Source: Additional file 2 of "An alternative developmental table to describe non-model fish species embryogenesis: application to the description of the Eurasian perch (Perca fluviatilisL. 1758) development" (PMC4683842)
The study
The authors describe perch development from fertilization to first oral feeding at about 13 °C, using time lapse microscopy and histology, to build a developmental table usable for non-model fish.

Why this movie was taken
It documents the gastrulation period (24–50 h post-fertilization), when the blastoderm moves over the yolk. Live, unstained, untreated eggs in their ribbon are filmed in transmitted light at low magnification (2×); there are no fluorescent markers. Each egg has a large jelly coat with tubular structures and a thin chorion; the yolk carries a lipid droplet. Single panel, several eggs in view. Five sequences are joined, each at 1 image per minute, played at 10 images per second; expect jumps at the joins and repeated frames. Embryos were normally replaced after 1 h of filming. No clock or scale bar; zygote diameter without jelly is about 0.98 mm.

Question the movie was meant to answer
How do the blastoderm margin, yolk and lipid droplet move or change during perch gastrulation?

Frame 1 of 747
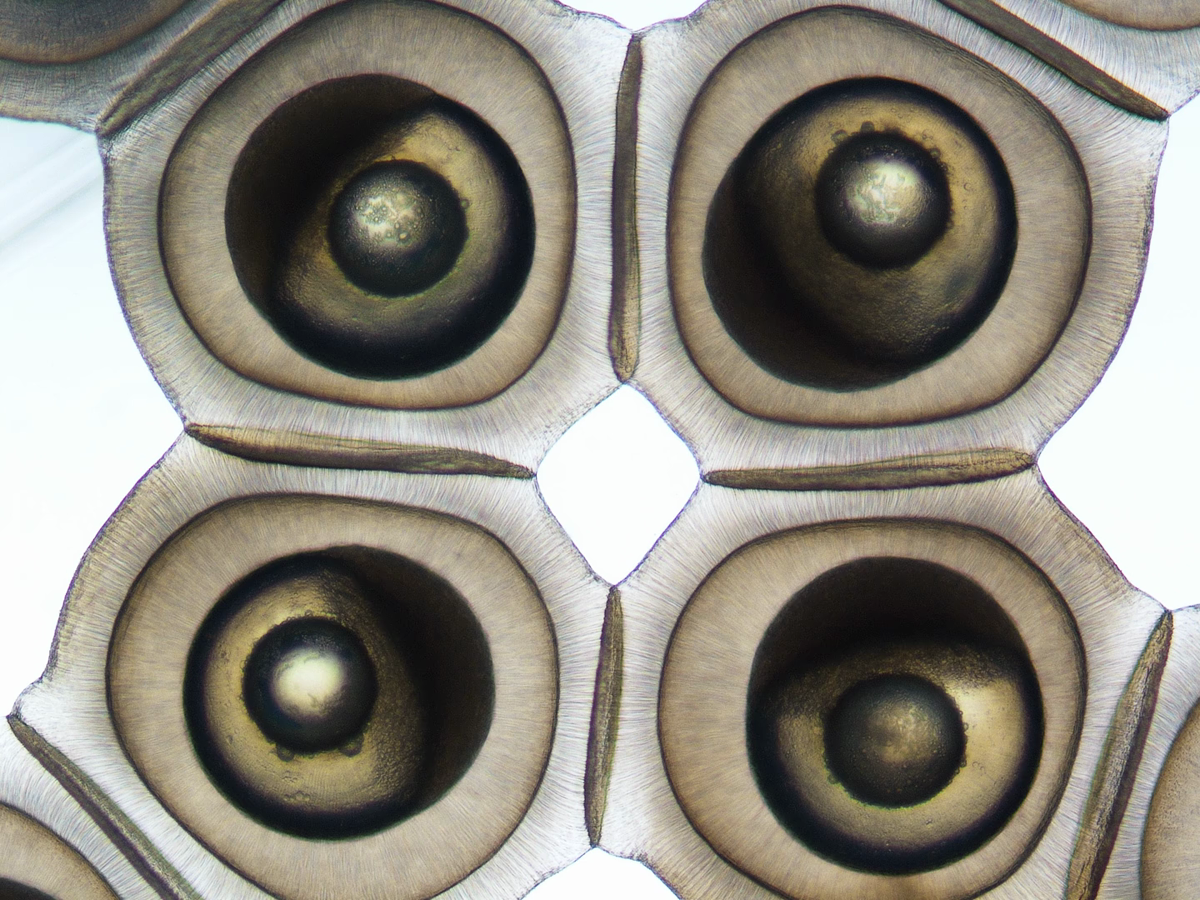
Four perch embryos, still joined in their egg ribbon, are probably at late blastula or the onset of gastrulation. In each, an opaque cap of cells, the blastoderm, sits on one side of a translucent yolk that holds one large lipid droplet with small droplets around its rim. The cap's smooth outline, with no large blastomeres bulging from it, suggests that cleavage has already made the cells small, although individual cells are not resolved at this magnification. The cap lies at a different angle in each egg, while the droplet faces the viewer in all four, probably because buoyant lipid keeps the yolk oriented that way.

A thin chorion encloses each embryo, and a thick jelly coat crossed by fine radial tubules surrounds it. Neighbouring coats meet along dense, flattened seams that hold the ribbon together.

In other teleosts, the blastoderm thins and spreads over the yolk by epiboly, pulled partly by the yolk syncytial layer and its cytoskeleton, while cells at the margin internalize to form mesendoderm and converge on the future body axis. The movie follows untreated embryos to ask how the margin advances and whether yolk and droplet shift with it. Much of the yolk is still uncovered here, so most of that spreading lies ahead.

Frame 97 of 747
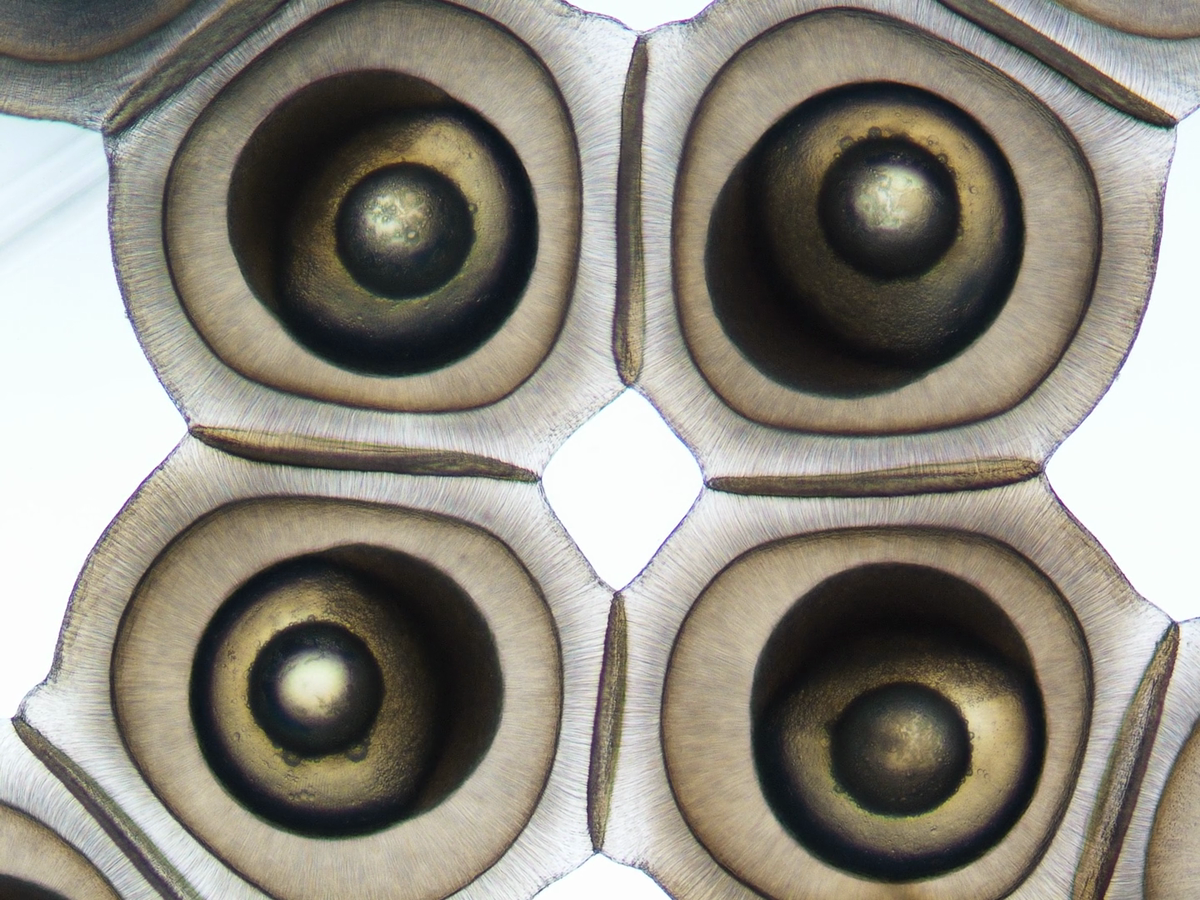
The blastoderm is beginning to thin and wrap around the yolk, which fits the onset of epiboly. The yolk bulges up into the cap, so its inner face arches and the thick cap turns gradually into a crescent, most clearly in the two lower embryos and also in the upper-left one. The upper-right embryo already looks domed at the start and changes least. The finely granular edge reaches a little further over the yolk, and the step where the cap meets bare yolk moves only about 1–3° along the outline.

Zebrafish embryos undergo a similar "doming", in which the surface layer expands and lowers tissue surface tension while deep cells intercalate radially [PMC5364273]. Perch cells are probably doing the same, although single cells are not resolved here. A tilt of the eggs is a weaker explanation, because three caps that face different ways change alike. The droplets shift by no more than about 3% of the embryo's diameter, away from the cap, so early spreading hardly displaces the lipid. No thickened germ ring or embryonic shield is evident yet.

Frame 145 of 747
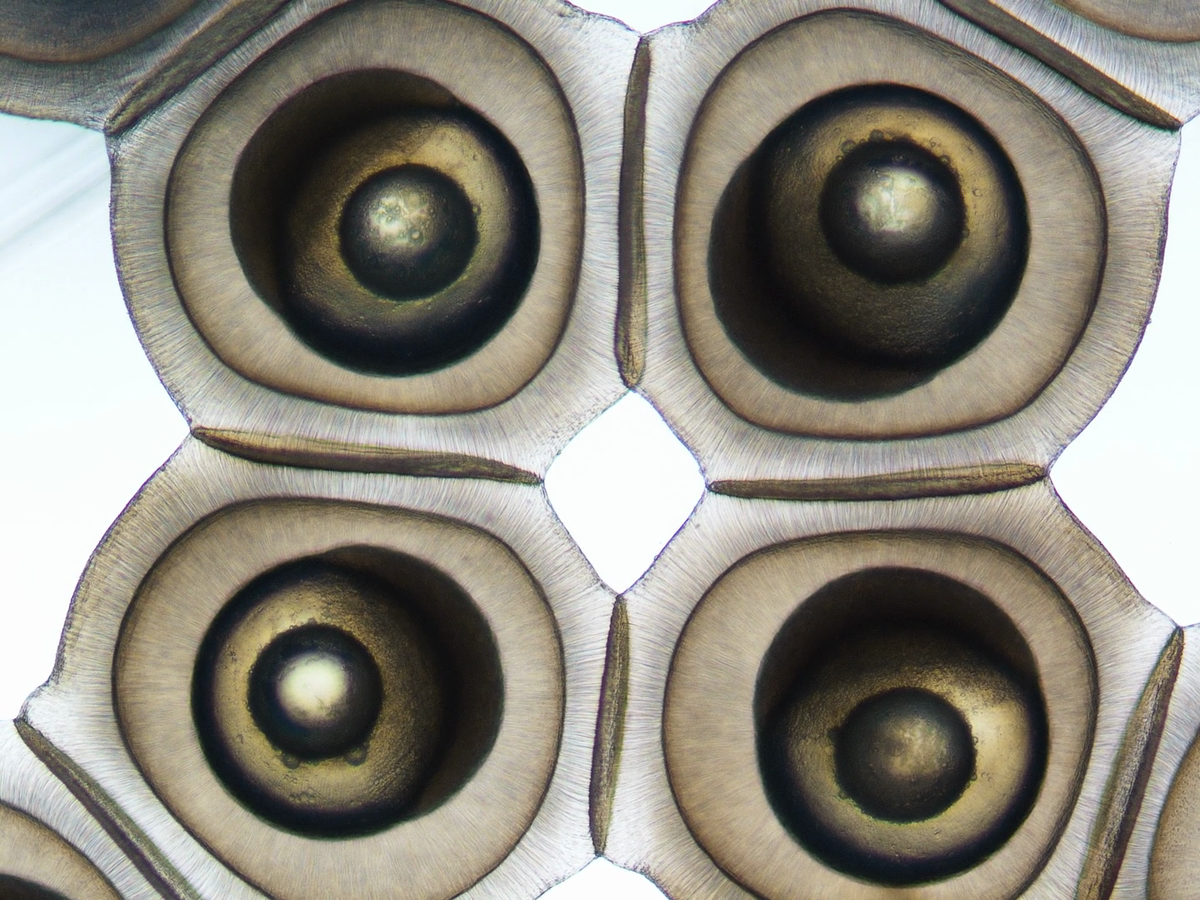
Epiboly is continuing: the blastoderm thins over its centre while its margin slowly creeps across the yolk. The lower-right embryo shows both at once. The yolk bulges further into the opaque cap, arching its inner face, while the granular sheet spreads past the side of the lipid droplet and narrows the clear yolk beside it. In the upper-left embryo this sheet now ends in a sharp, thin front against clear yolk. The yolk also darkens around the droplet in the upper-right embryo, as expected if more cells now lie in the light path. The change is gradual over about 40 minutes.

Thinning together with marginal advance suggests that cells are being redistributed rather than simply added. Deep cells are probably intercalating radially, while the yolk syncytial layer may be helping to draw the margin along, but neither is resolved here. The droplet and its small satellites nearly keep their place in the yolk, so the front is advancing past nearly stationary lipid. A germ ring or shield still cannot be distinguished.

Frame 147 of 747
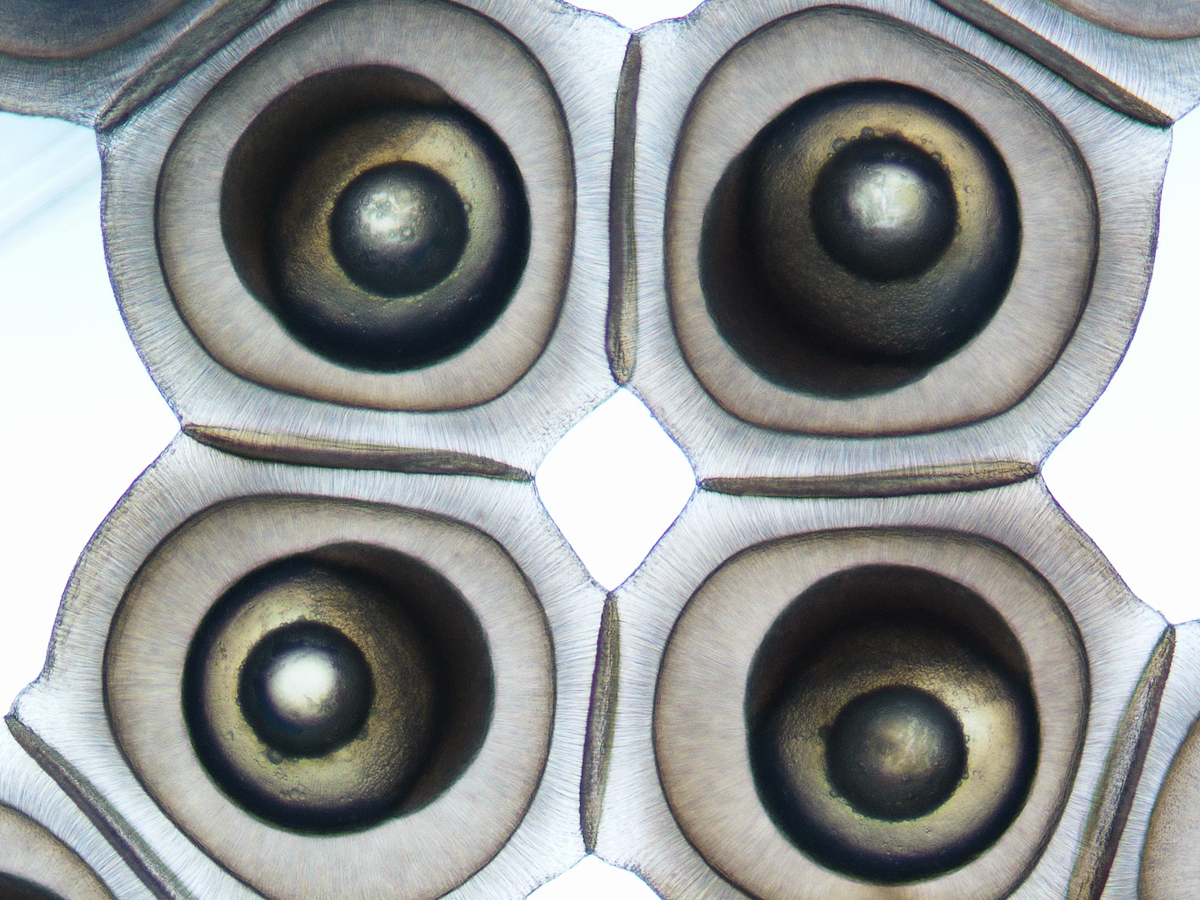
The embryos show no clear new step in epiboly here. The whole ribbon shifts and the lighting changes between nearly adjacent frames, so this is probably a join between sequences. The gap is of unknown length but probably short, because in all four embryos the inner face of the cap, the step onto bare yolk and the granular front keep their places relative to the embryo's outline.

Changed lighting makes the finely granular sheet look more extensive beside the droplet, particularly in the lower-left and upper-left embryos, but it has not measurably advanced.

The main droplet stays in place within each yolk, while a small satellite in the lower-left embryo has shifted around its rim, so some time did pass. It probably drifts in the yolk or is carried by slow cytoplasmic flow, rather than being pushed by the margin. My earlier statement that the satellites keep their place therefore holds only within that sequence. No shield or germ ring is distinguishable.

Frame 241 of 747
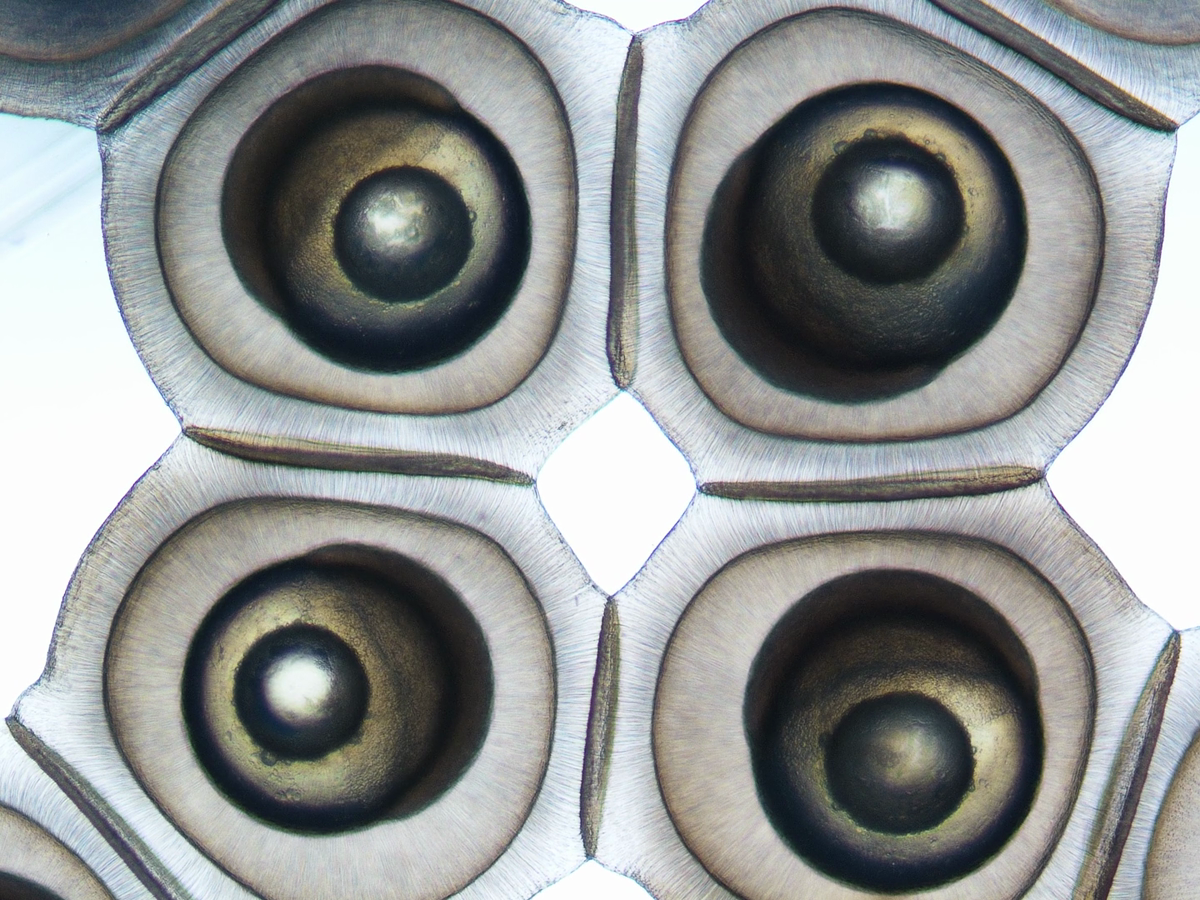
Epiboly continues, and the blastoderm is now separating into a thinner centre and a denser marginal zone. The lower-right embryo shows this best. The yolk arches further beneath the opaque cap, exposing a paler brown, finely granular sheet, and a darker arc gradually emerges between this sheet and the granular leading edge near the droplet. The lower-left embryo shows a similar, fainter arc, while in the upper-left one the sharp front of the granular sheet moves further over the clear yolk. The steps where the cap meets yolk move about 5° along the outline in roughly 80 minutes, towards the yolk pole.

Radial intercalation is probably still thinning the centre. The arc could be an early germ ring, where other teleosts' marginal cells accumulate and internalize. It could equally be the curved rim of the thick cell mass seen obliquely, so internalization is not shown, and no embryonic shield is distinguishable.

Each main droplet creeps away from the cap by about 1–2% of the embryo's diameter at most. This is close to what can be measured, so blastoderm spreading displaces the lipid very little, even as the front passes it.

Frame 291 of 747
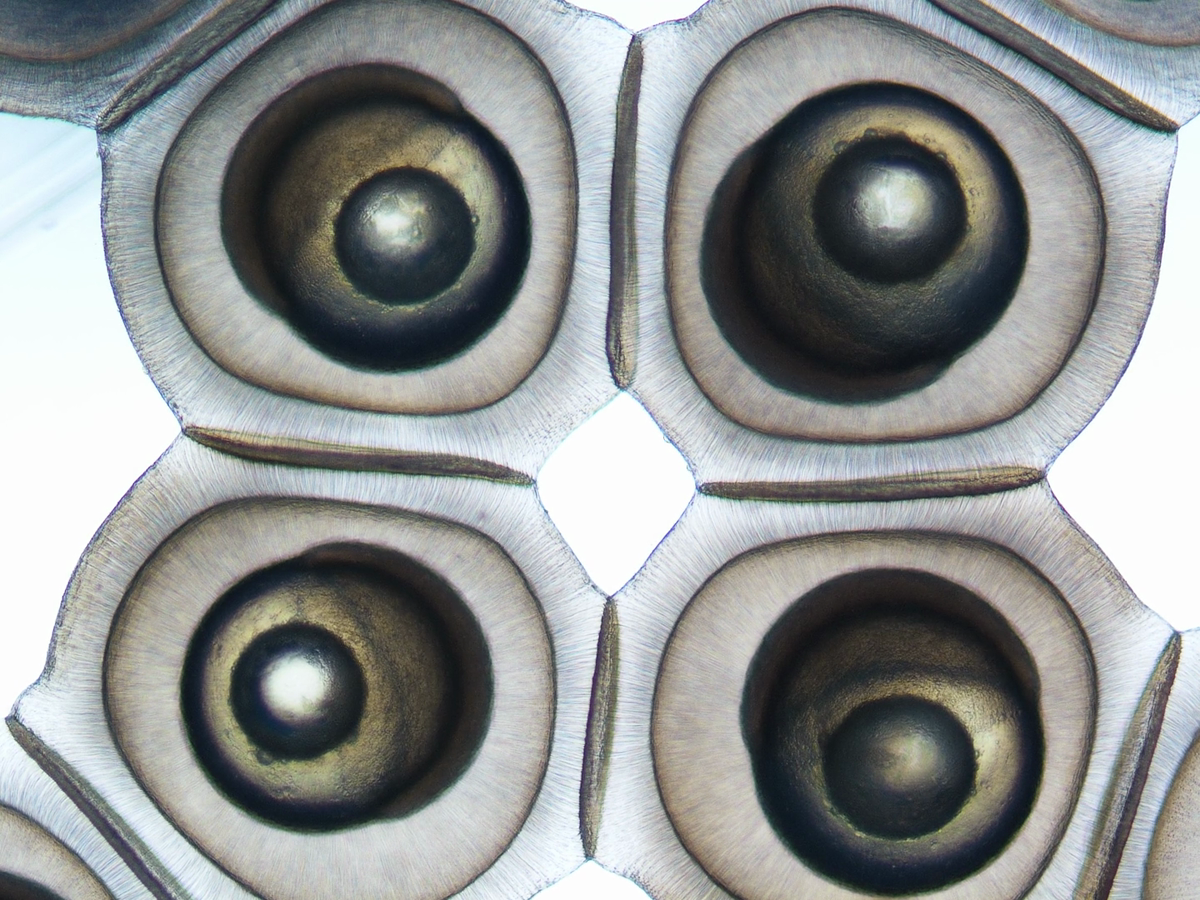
The blastoderm keeps thinning and spreading, and the lower-left embryo now shows clearest how it divides into zones. The yolk bulges further beneath the opaque cap, which narrows, and a wider stretch of thin, finely granular sheet comes into view. A faint curved boundary within that sheet gradually sharpens between the thinned centre and the granular tissue nearer the droplet. The change is slow and steady over about 40 minutes.

The lower-right embryo keeps its darker arc in a comparable place, so the zoning appears in two embryos lying at different angles. That modestly favours an early germ ring, where marginal cells are probably accumulating, over a chance viewing effect. Inward movement of cells is still not resolved, and no shield stands out. Ahead of these arcs the thin granular front still leads, clearest in the upper-left embryo.

Three droplets, all except the upper-right one, shift away from the cap by about 0.5–1% of the embryo's diameter. A slight egg tilt, spreading tissue or yolk flow could each explain so small a drift, so it is not evidence that the margin pushes the lipid.

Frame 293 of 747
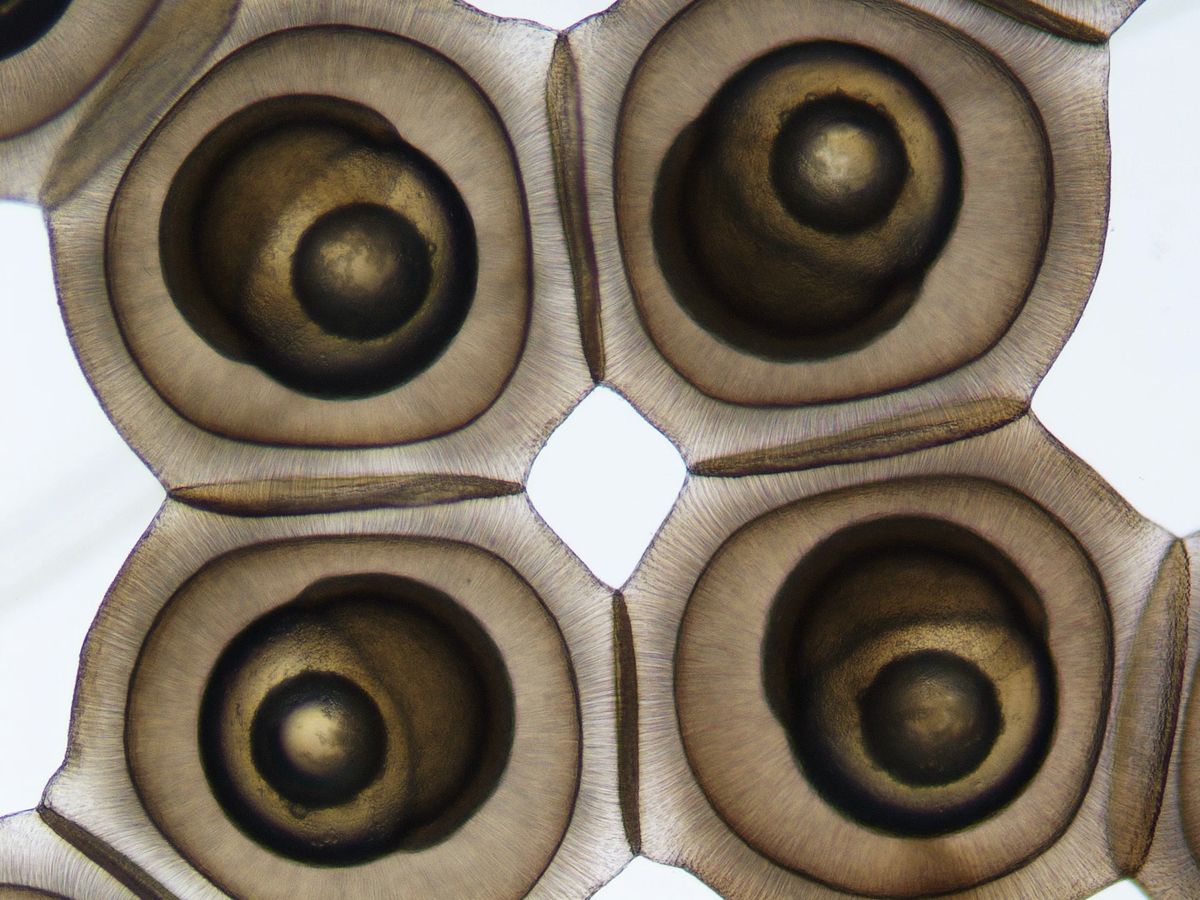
The blastoderm has moved clearly further through epiboly across what is probably another join. The same four embryos return, slightly turned with the ribbon. Their steps onto bare yolk lie about 6° nearer the yolk pole than before, and the leading front has advanced too. At the pace seen within the neighbouring sequences this is one to two hours of spreading. All four now show a curved boundary between a brown, fairly even cell sheet and the paler granular zone around the droplet. The opaque crescent also looks thinner in the upper-left embryo, though dimmer lighting sharpens these contrasts.

The boundary runs towards the notches where the cap's outline steps down onto the yolk, so it probably marks the rim of the thick cell mass. The granular zone beyond it still ends in its own thin front against clear yolk, clearest in the upper-left embryo. Spreading therefore seems to have two levels, a thick cell mass and a thinner layer ahead of it, which may be enveloping layer or yolk syncytial layer.

A germ ring could lie along the thick rim, but internalization is not resolved, and no shield is distinguishable. The droplets now lie up to about 4% of the embryo's diameter further from the cap, but some also shift sideways, so slight turning of the eggs may contribute.

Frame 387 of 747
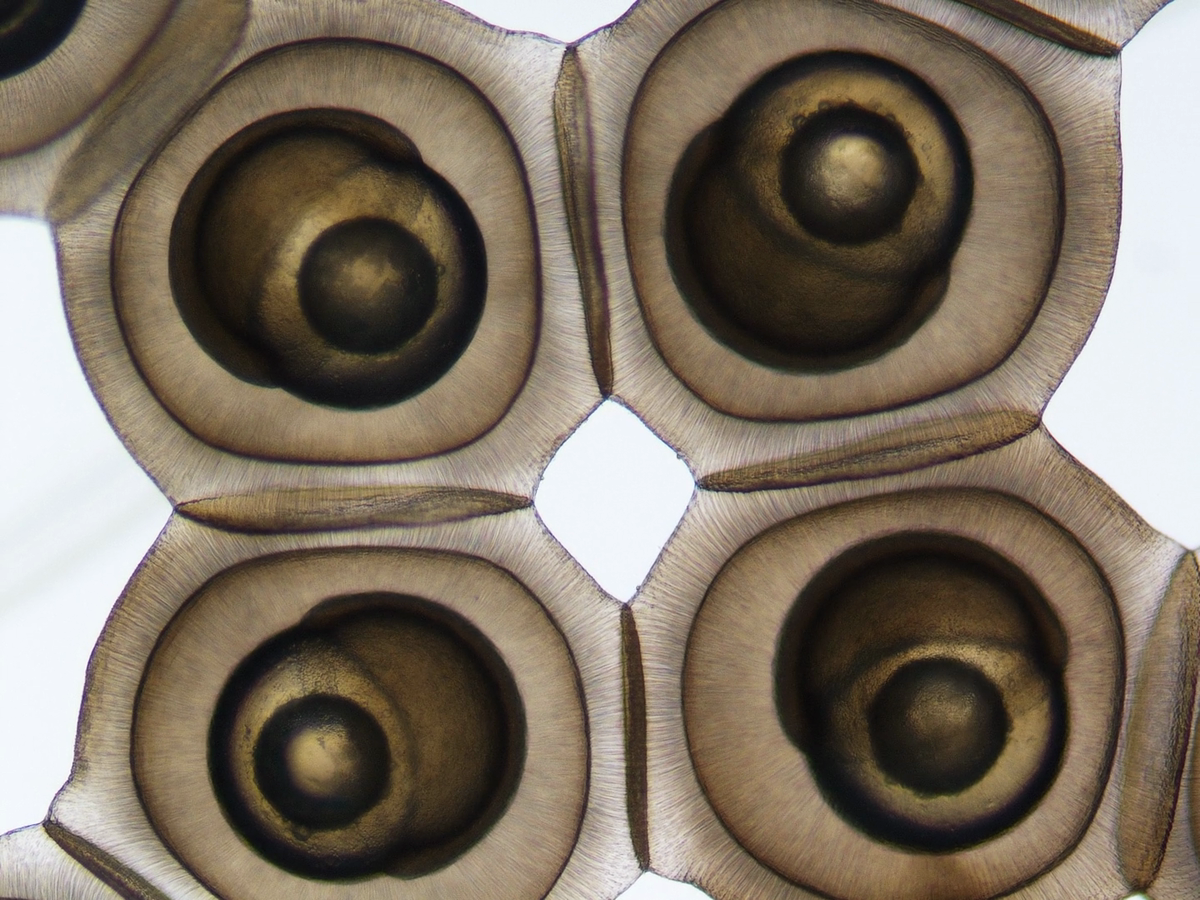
All four embryos advance through epiboly: the blastoderm thins over its centre while its margin moves steadily across the yolk. The steps where the cell cap meets bare yolk shift about 8–9° closer to the yolk pole in roughly 80 minutes, clearly faster than in the early sequences, and the opaque crescent narrows. In the lower-left embryo the curved boundary creeps towards the droplet as the brown cell sheet widens. The thin granular front stays ahead of the boundary and advances too, clearest beside the droplet in the upper-left and lower-right embryos.

The steps deepen into notches, and the uncovered yolk comes to bulge beyond the rim. That is what a tightening margin would produce, although a thicker rim could also exaggerate the step. Cells are probably being retained or gathered there, as expected of a germ ring. Internalization is not resolved, and no shield stands out. In zebrafish, a contractile actomyosin belt in the yolk syncytial layer, ahead of the enveloping layer, helps pull the margin [PMC8585776]; something similar may act here.

The droplets shift differently: the lower-left one moves about 5% of the embryo's diameter away from the cap, while the lower-right one creeps about 2% back toward it. The advancing margin is therefore not visibly pushing the lipid in one direction.

